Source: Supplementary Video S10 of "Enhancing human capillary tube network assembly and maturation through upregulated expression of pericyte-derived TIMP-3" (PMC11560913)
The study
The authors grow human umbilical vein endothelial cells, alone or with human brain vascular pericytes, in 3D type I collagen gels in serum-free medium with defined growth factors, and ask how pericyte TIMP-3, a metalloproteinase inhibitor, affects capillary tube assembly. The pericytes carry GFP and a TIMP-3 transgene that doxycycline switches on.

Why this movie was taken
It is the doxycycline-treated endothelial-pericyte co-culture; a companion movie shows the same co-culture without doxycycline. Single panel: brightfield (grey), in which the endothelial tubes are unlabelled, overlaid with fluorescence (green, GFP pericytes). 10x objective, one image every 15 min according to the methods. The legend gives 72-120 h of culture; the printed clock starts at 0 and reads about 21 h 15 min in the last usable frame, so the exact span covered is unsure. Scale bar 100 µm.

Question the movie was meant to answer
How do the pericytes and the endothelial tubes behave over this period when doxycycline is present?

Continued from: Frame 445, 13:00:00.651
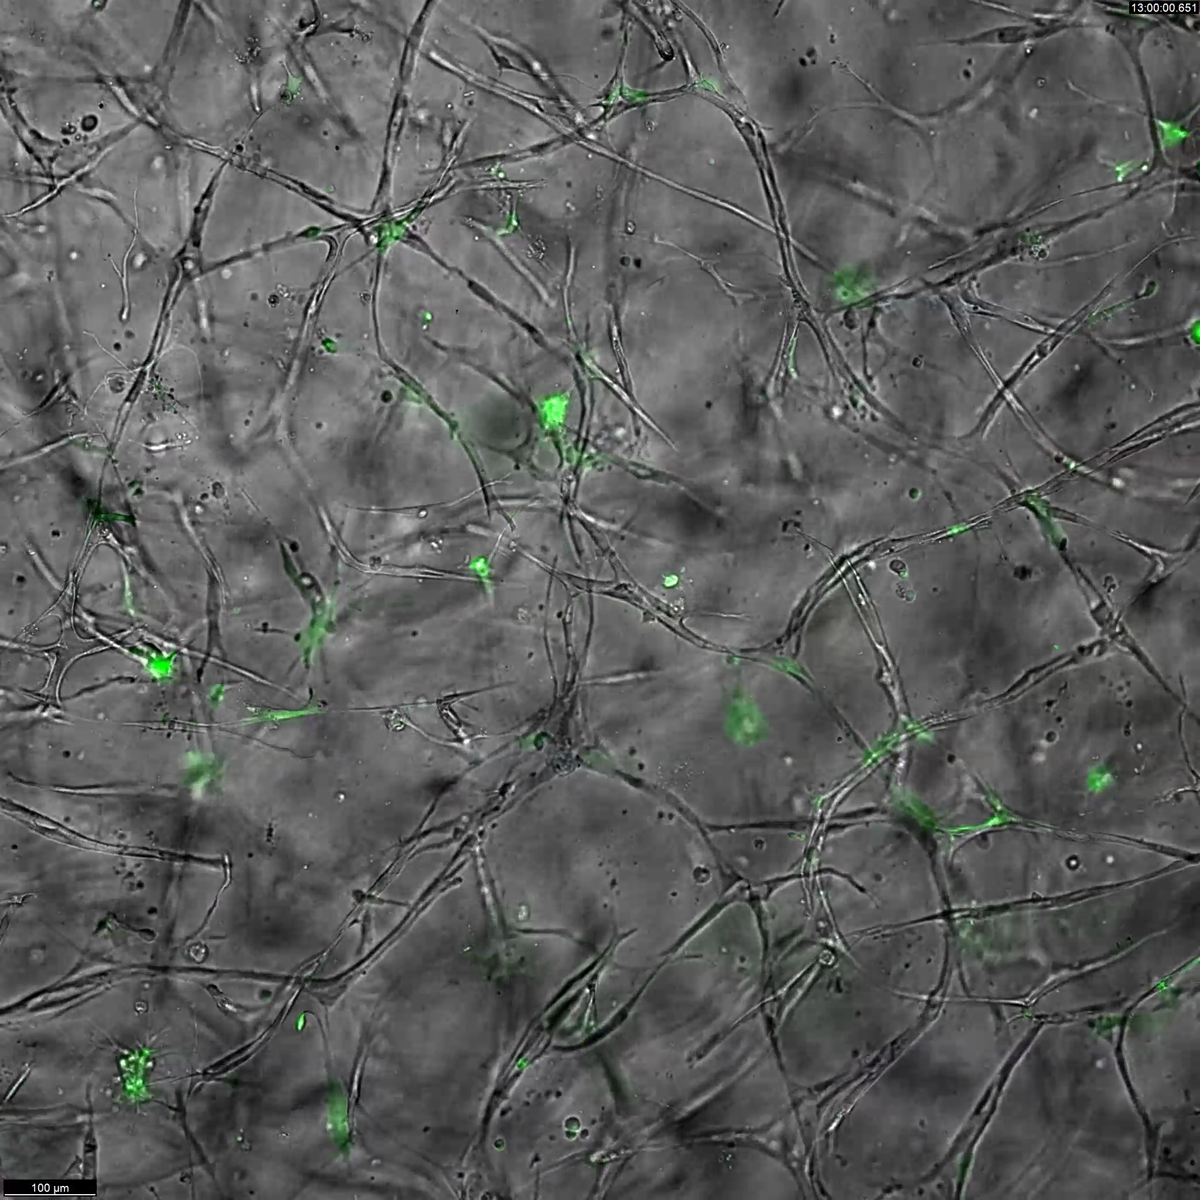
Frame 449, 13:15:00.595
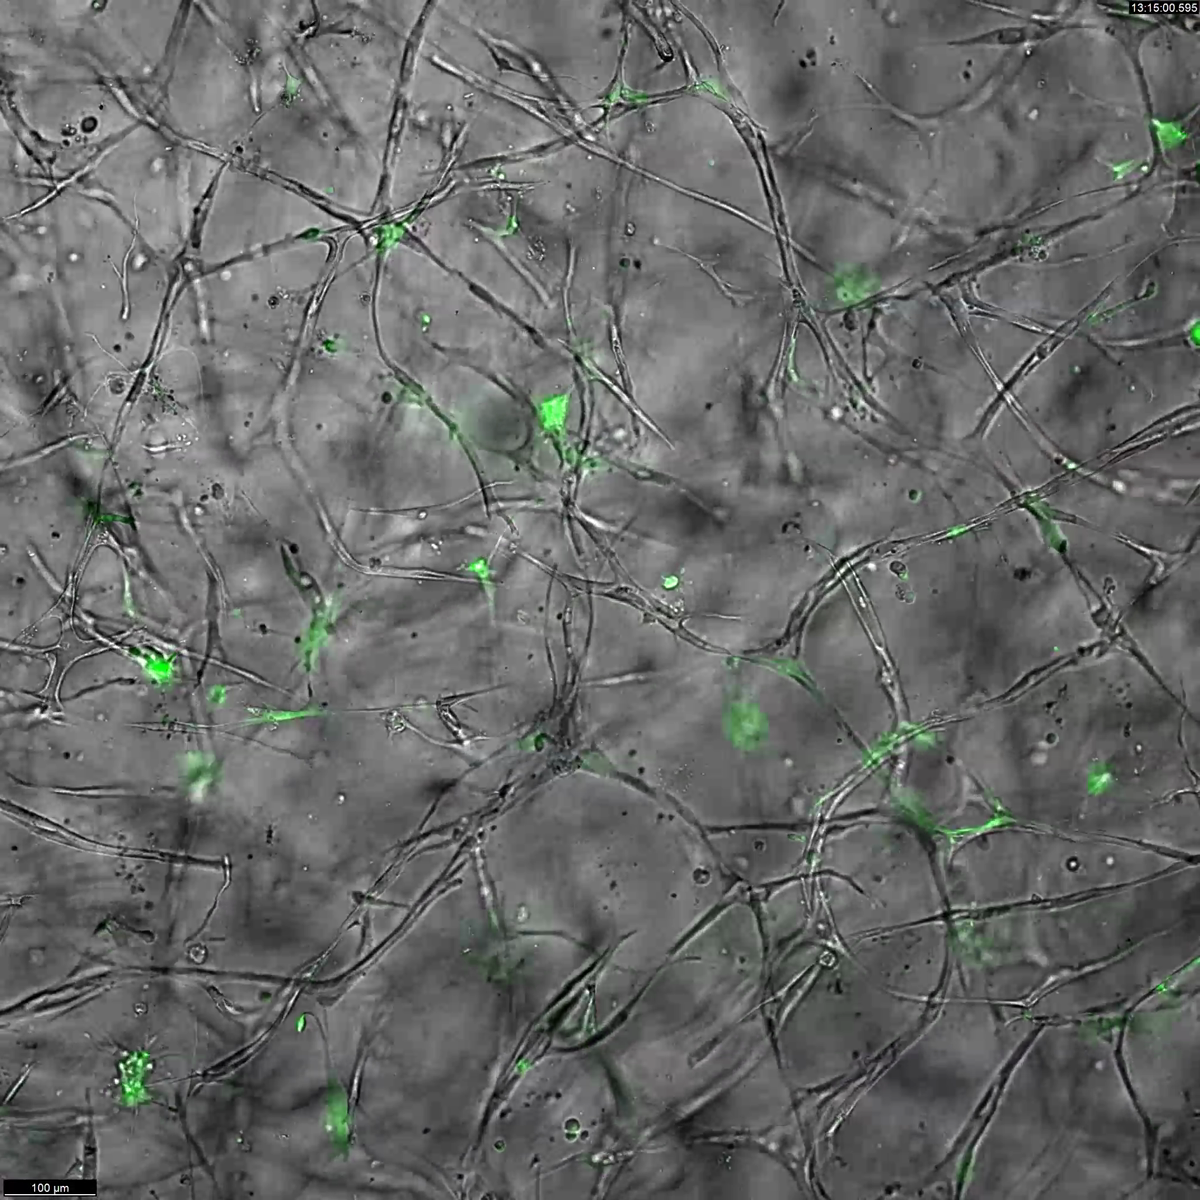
The co-culture does not visibly change over these 15 minutes. Endothelial branches keep their narrow calibre, with no convincing sprouting, fusion or retraction, and small shifts in strand clarity are no larger than the focus drift. This fits endothelial remodelling that is slow relative to the imaging interval, as before.

Pericytes hold their positions. Nearly all of them look somewhat brighter or sharper at once, which points to focus or exposure rather than to the cells. The faint longer extension below the compact pericyte at the end of the horizontal endothelial tube, and the sharper wedge of the bright pericyte near the hub, are therefore weak evidence for new probing or tension. At upper right, the distal patch remains separate from the pericyte body, so the broad process has not re-formed. Nothing here bears on TIMP-3.

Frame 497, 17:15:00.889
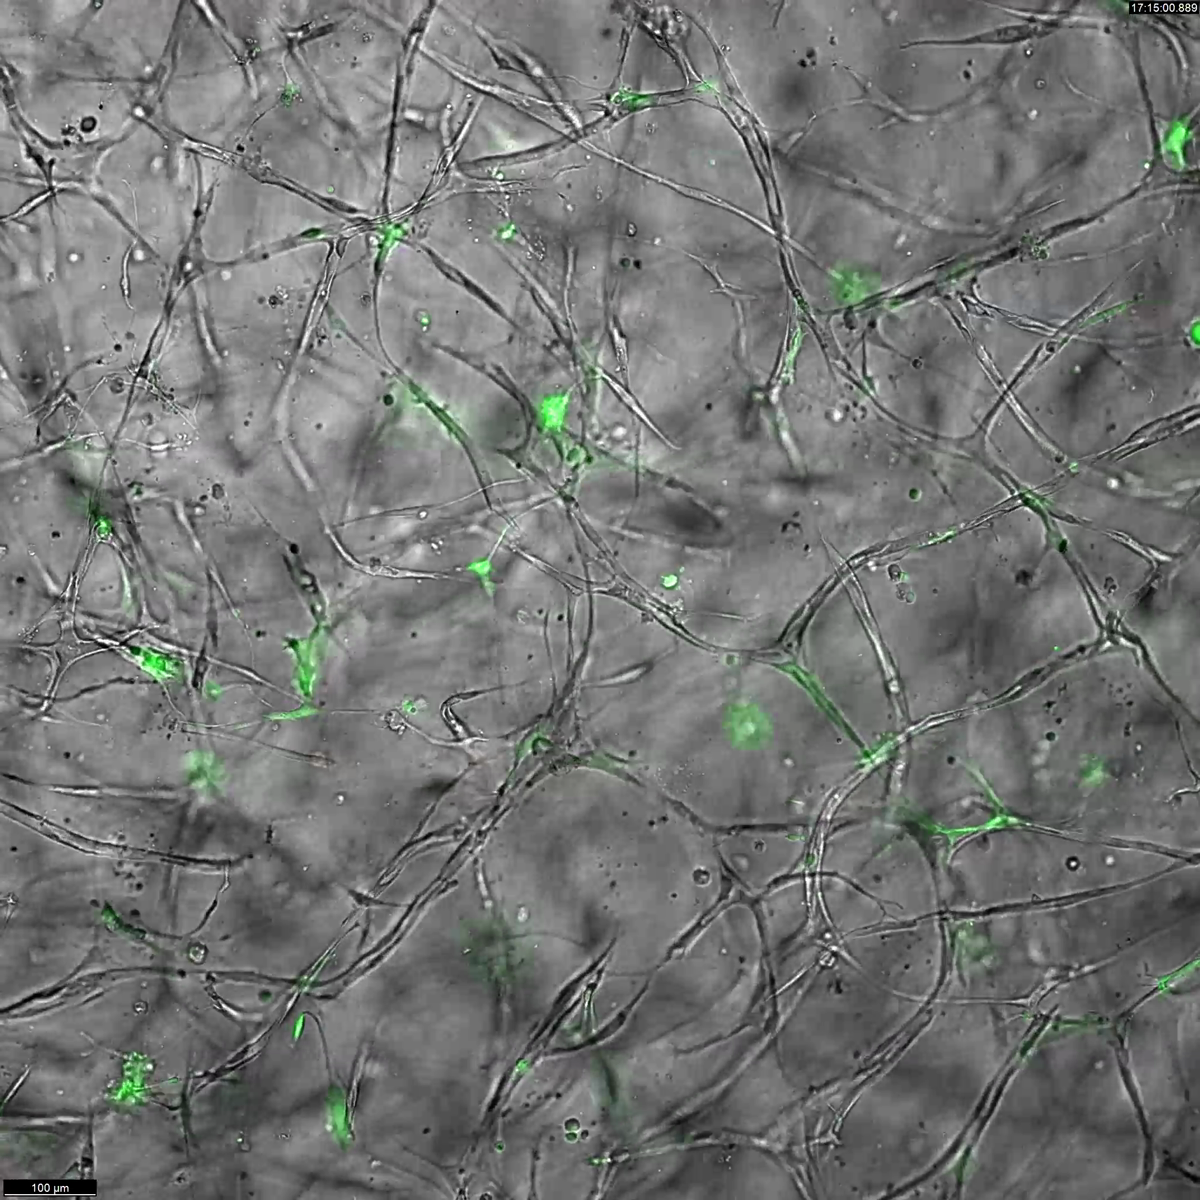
Pericytes are extending along strands and towards one another, while endothelial cells keep a narrow, largely intact network and close one more loop. Left of centre, the formerly diffuse pericyte pushes its lower end about 40-50 µm downward, reaching the streaked pericyte after roughly two to three hours. It then fills out into a broad body, consistent with protrusion followed by body flow, although movement into focus contributes and contact is unproven. Right of centre, pericyte signal bridges the gap between upper and lower junctions, forming a streak of about 140 µm along the strand. This reverses its earlier mid-strand thinning and fits re-spreading on an existing surface.

Other protrusions fail. The upper-right distal patch disappears early, probably retracted or lost from focus, and the main pericyte gathers into a compact body. The pericyte at the end of the horizontal tube instead tapers towards the neighbouring endothelial strand.

At lower right, the advancing endothelial sprout forks at its tip and, by the end, one arm meets the strand opposite, a probable anastomosis followed as it approached. Other strands look clearer, but focus change prevents counting these as growth. Invasion and pericyte spreading thus continue with doxycycline; TIMP-3's influence on their extent remains unresolved.

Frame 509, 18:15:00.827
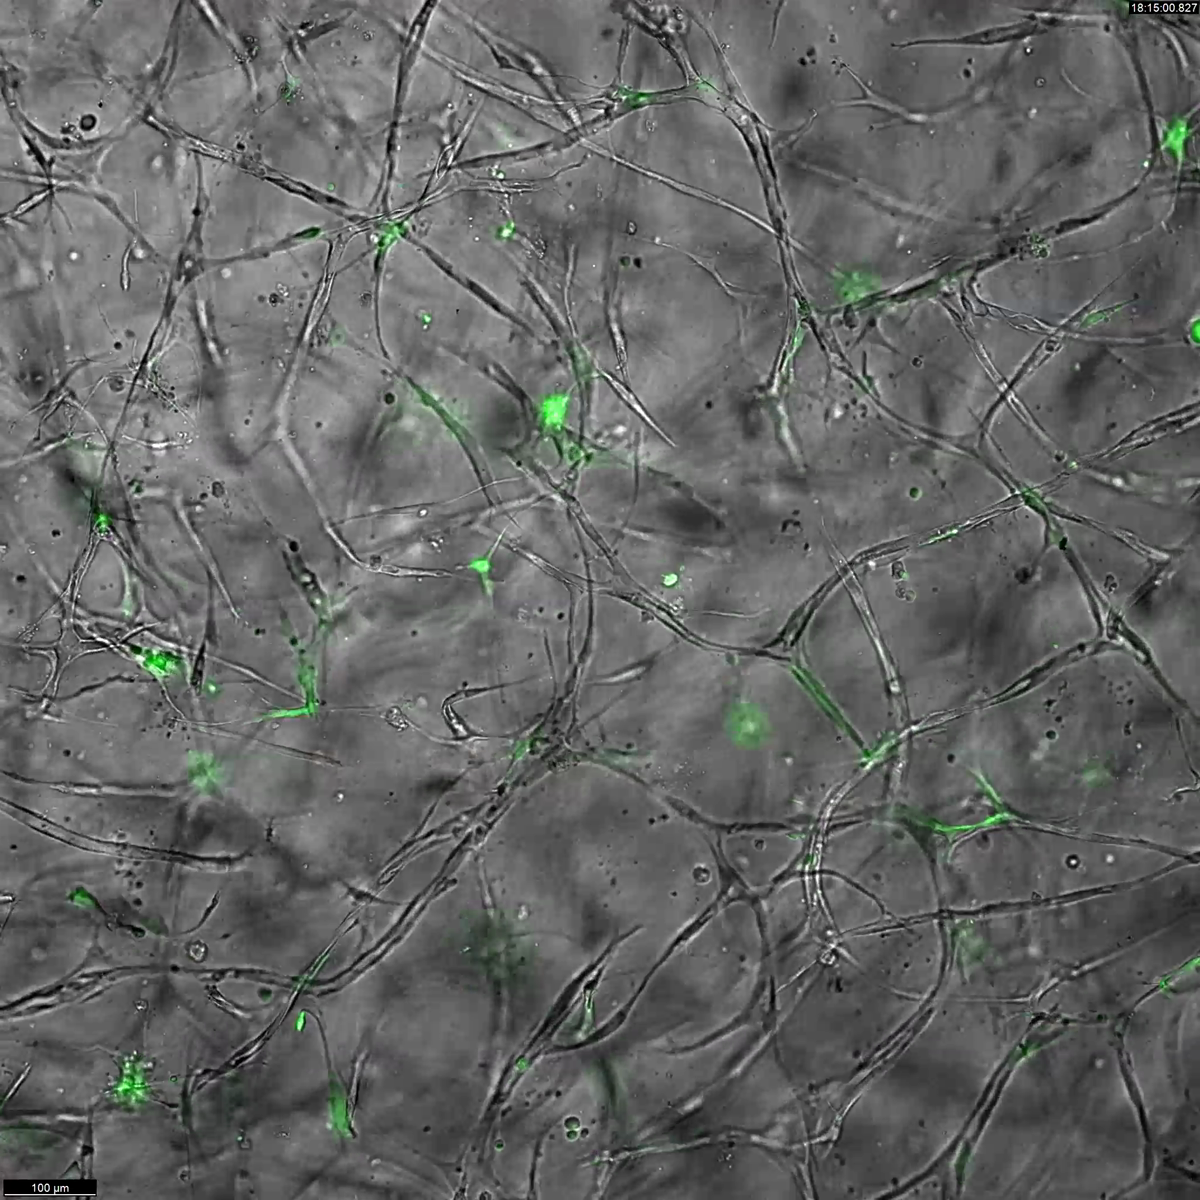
Pericytes are again giving up broad spread shapes for narrower, branched ones, while endothelial cells secure one link and lose another. At lower right, the touching sprout tip fills out into a continuous joint with the strand opposite, strengthening the reading of anastomosis. At lower left, the short branch that hung from the blind end of the horizontal tube detaches there and its freed end draws back, so local pruning continues. Elsewhere the network keeps its layout and calibre.

Left of centre, the broad pericyte first splits its upper part into a fork, then progressively thins into slender arms around the endothelial tip. Its lower end still meets the streaked pericyte, whose far tail fades as its signal concentrates at the meeting point. This fits retraction between persisting adhesions, with tension perhaps shared across the contact, though GFP cannot show whether the cells are joined and focus contributes to the dimming.

At lower left, a pericyte beside a short endothelial segment shifts its body roughly 35 µm outward and becomes more compact, consistent with crawling. The streak bridging two lower-right junctions fades, leaving signal mainly at one, by retraction or defocus. The long pericyte streak right of centre persists. TIMP-3's contribution remains untested here.

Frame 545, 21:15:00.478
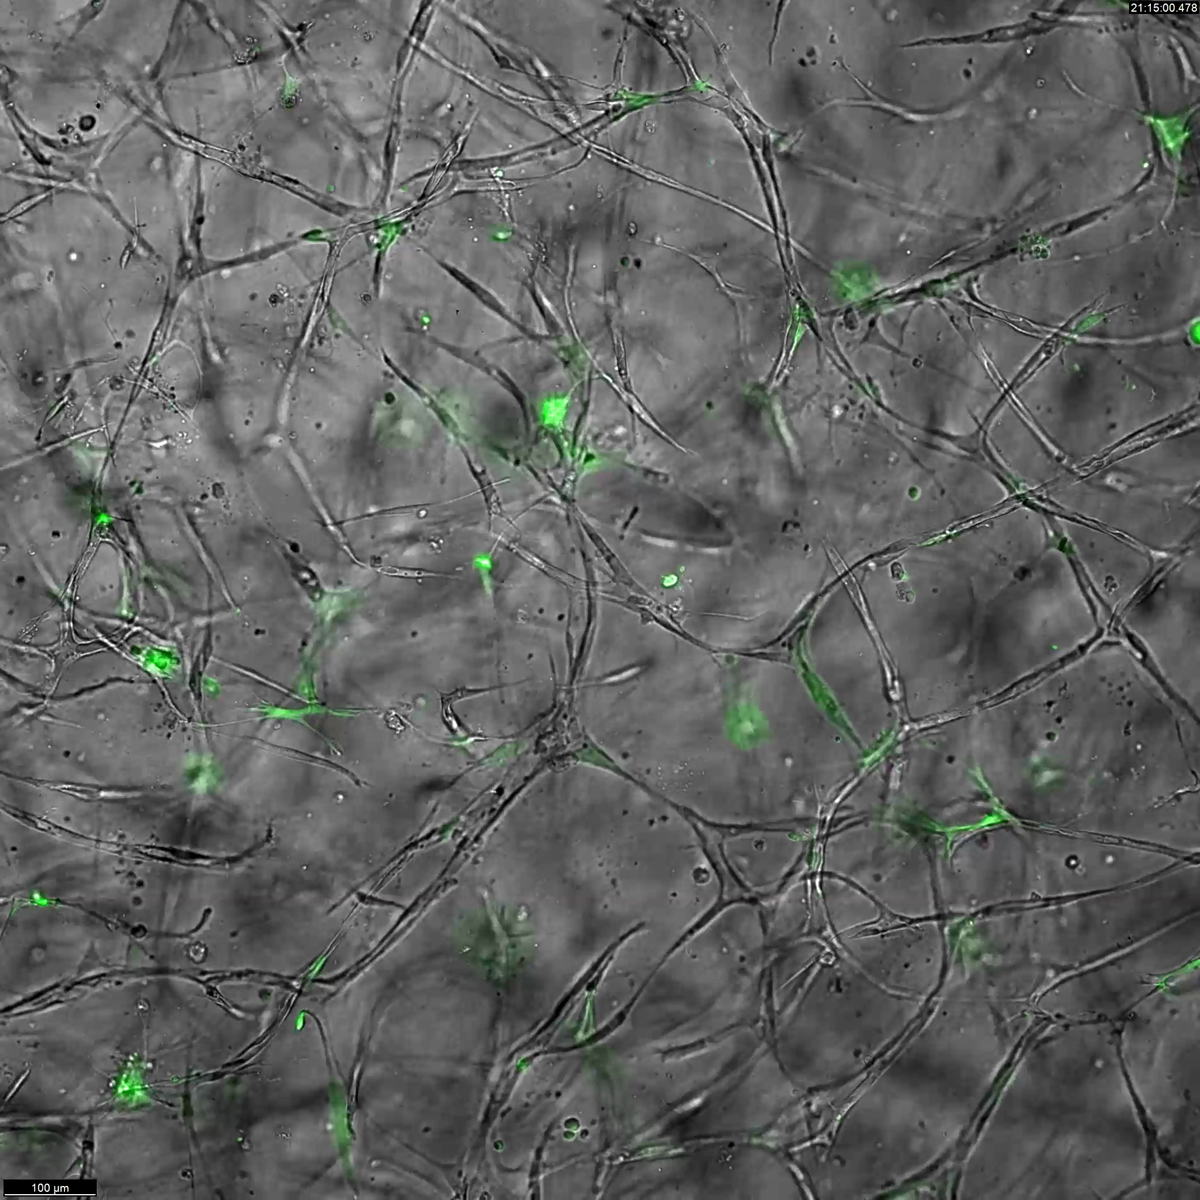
Pericytes re-spread and crawl while endothelial tips keep advancing, so the co-culture is still remodelling at the end. Left of centre, the paired pericytes redistribute in sequence: the upper cell's lower end first rounds up, then its signal thins and broadens around the endothelial tip, partly by focus change. The streaked cell tries a downward branch, then extends about 40 µm along its axis late in the interval. Such trial protrusions and retractions fit shifting adhesions, and do not establish a stable contact between the two.

At lower left, a pericyte elongates, then draws its body about 40-50 µm outward and releases its rear. Near the right edge, the out-of-focus pericyte rebuilds a thin process toward the place its body occupied at the start, and in the last images its signal passes along it, some 50 µm, so it retraces its old path, perhaps through a channel it had left in the matrix. Near the central hub, pericyte signal reaches toward a blind sprout, probably by process extension.

At least one left-hand endothelial sprout advances roughly 30 µm, while the newly detached branch there stays free, and most tubes stay narrow and intact. Endothelial invasion and pericyte motility thus persist with doxycycline; only the untreated companion can show whether TIMP-3 restrains widening or recruitment, or stabilises tubes.

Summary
The printed clock passes 24 h and restarts, so the movie spans about 45 h, which fits the legend's 72-120 h. Endothelial cells begin as a branched network of slender strands, some probably with lumens. They keep remodelling it by sprouting, joining and local loss of links. Between about 24 and 32 h elapsed, several branches at right converge on one junction that persists to the end, and at lower right a sprout is followed across a loop until it joins the strand opposite at about 41-42 h. Beyond the bright clumped pericyte, a thin strand breaks at about 31 h, and its ends draw apart and never rejoin. Most main branches stay narrow, and general regression is absent.

Pericytes move mainly by protrusion, gathering of the body and rear release, probably through actin and actomyosin. Some crawl tens of micrometres along endothelial strands, especially between 11:45 and 23:15 in the first cycle, and others re-spread late. Many stay near their starting positions. Two rounded pericytes lose their GFP, one over about three hours (18-21 h) and one within a single 15 min step (about 24.5 h), probably by dying. Total GFP-bright area roughly halves over the first day, but defocused, unmoving cells dim as much, so dimming alone does not show cell loss.

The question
The movie answers partly. With doxycycline, the endothelial network persists, mostly narrow, while sprouts advance and some strands join (first-cycle 09:30 and 23:15; second-cycle 05:00, 17:15 and 18:15). Pericytes remain motile, and some elongate along tubes, as right of centre at the end. However, the bright clumped cell and the defocused cell right of centre move less than about 6 µm over 45 h, so recruitment looks incomplete. In the companion movie with the same clock (Video 9, presumably the untreated culture), detectable strand length falls by about half, against 15-30% here. That would fit protection of tubes by TIMP-3, but it is one field each, starting from different densities, and the measure depends on focus and contrast. Brightfield cannot reliably measure lumens, and projection cannot prove contact. Whether TIMP-3 causes the narrow calibre, limited recruitment or stability needs both conditions quantified across replicates.

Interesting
1. Pericytes repeatedly change shape with little net travel, notably the upper-right cell, and a right-edge cell moves about 50 µm away along a thin process and returns along the same path at the end. Protrusion may be uncoupled from lasting translocation by confinement, strong adhesion or pre-existing channels. In related cultures, endothelial cells can migrate within existing tunnels without MT1-MMP (PMC9441561), so motility under TIMP-3 is not surprising if pericytes can do likewise. Confidence is moderate to high for the behaviour, low for the cause. Track cells in 3D with and without doxycycline, including GFP-only controls, and inhibit myosin or MT1-MMP.

2. The strand beyond the bright clumped pericyte breaks while the network around it holds, and the stub on the pericyte's side thickens as it recoils. Its free end later bends toward a neighbouring strand, so the oval outline seen there at the end is probably two strands around an older out-of-focus shadow, not a widened lumen. Tension from contractile pericytes or from growing neighbours could select which links survive. Confidence is high for the break, low for the cause. Image labelled endothelium and basement membrane in confocal stacks, and cut strands by laser to measure recoil.

3. Two rounded pericytes lose GFP differently while neighbours stay motile. The one by the central tube swells a smooth bleb and then fades; the one beside the hub detaches, rounds up and empties abruptly. Survival may depend on adhesion or endothelial factors, though doxycycline or TIMP-3 toxicity is possible. Death is likely, its route uncertain. Add caspase and membrane-integrity reporters, vary PDGF-BB, and compare doxycycline with and without the transgene.

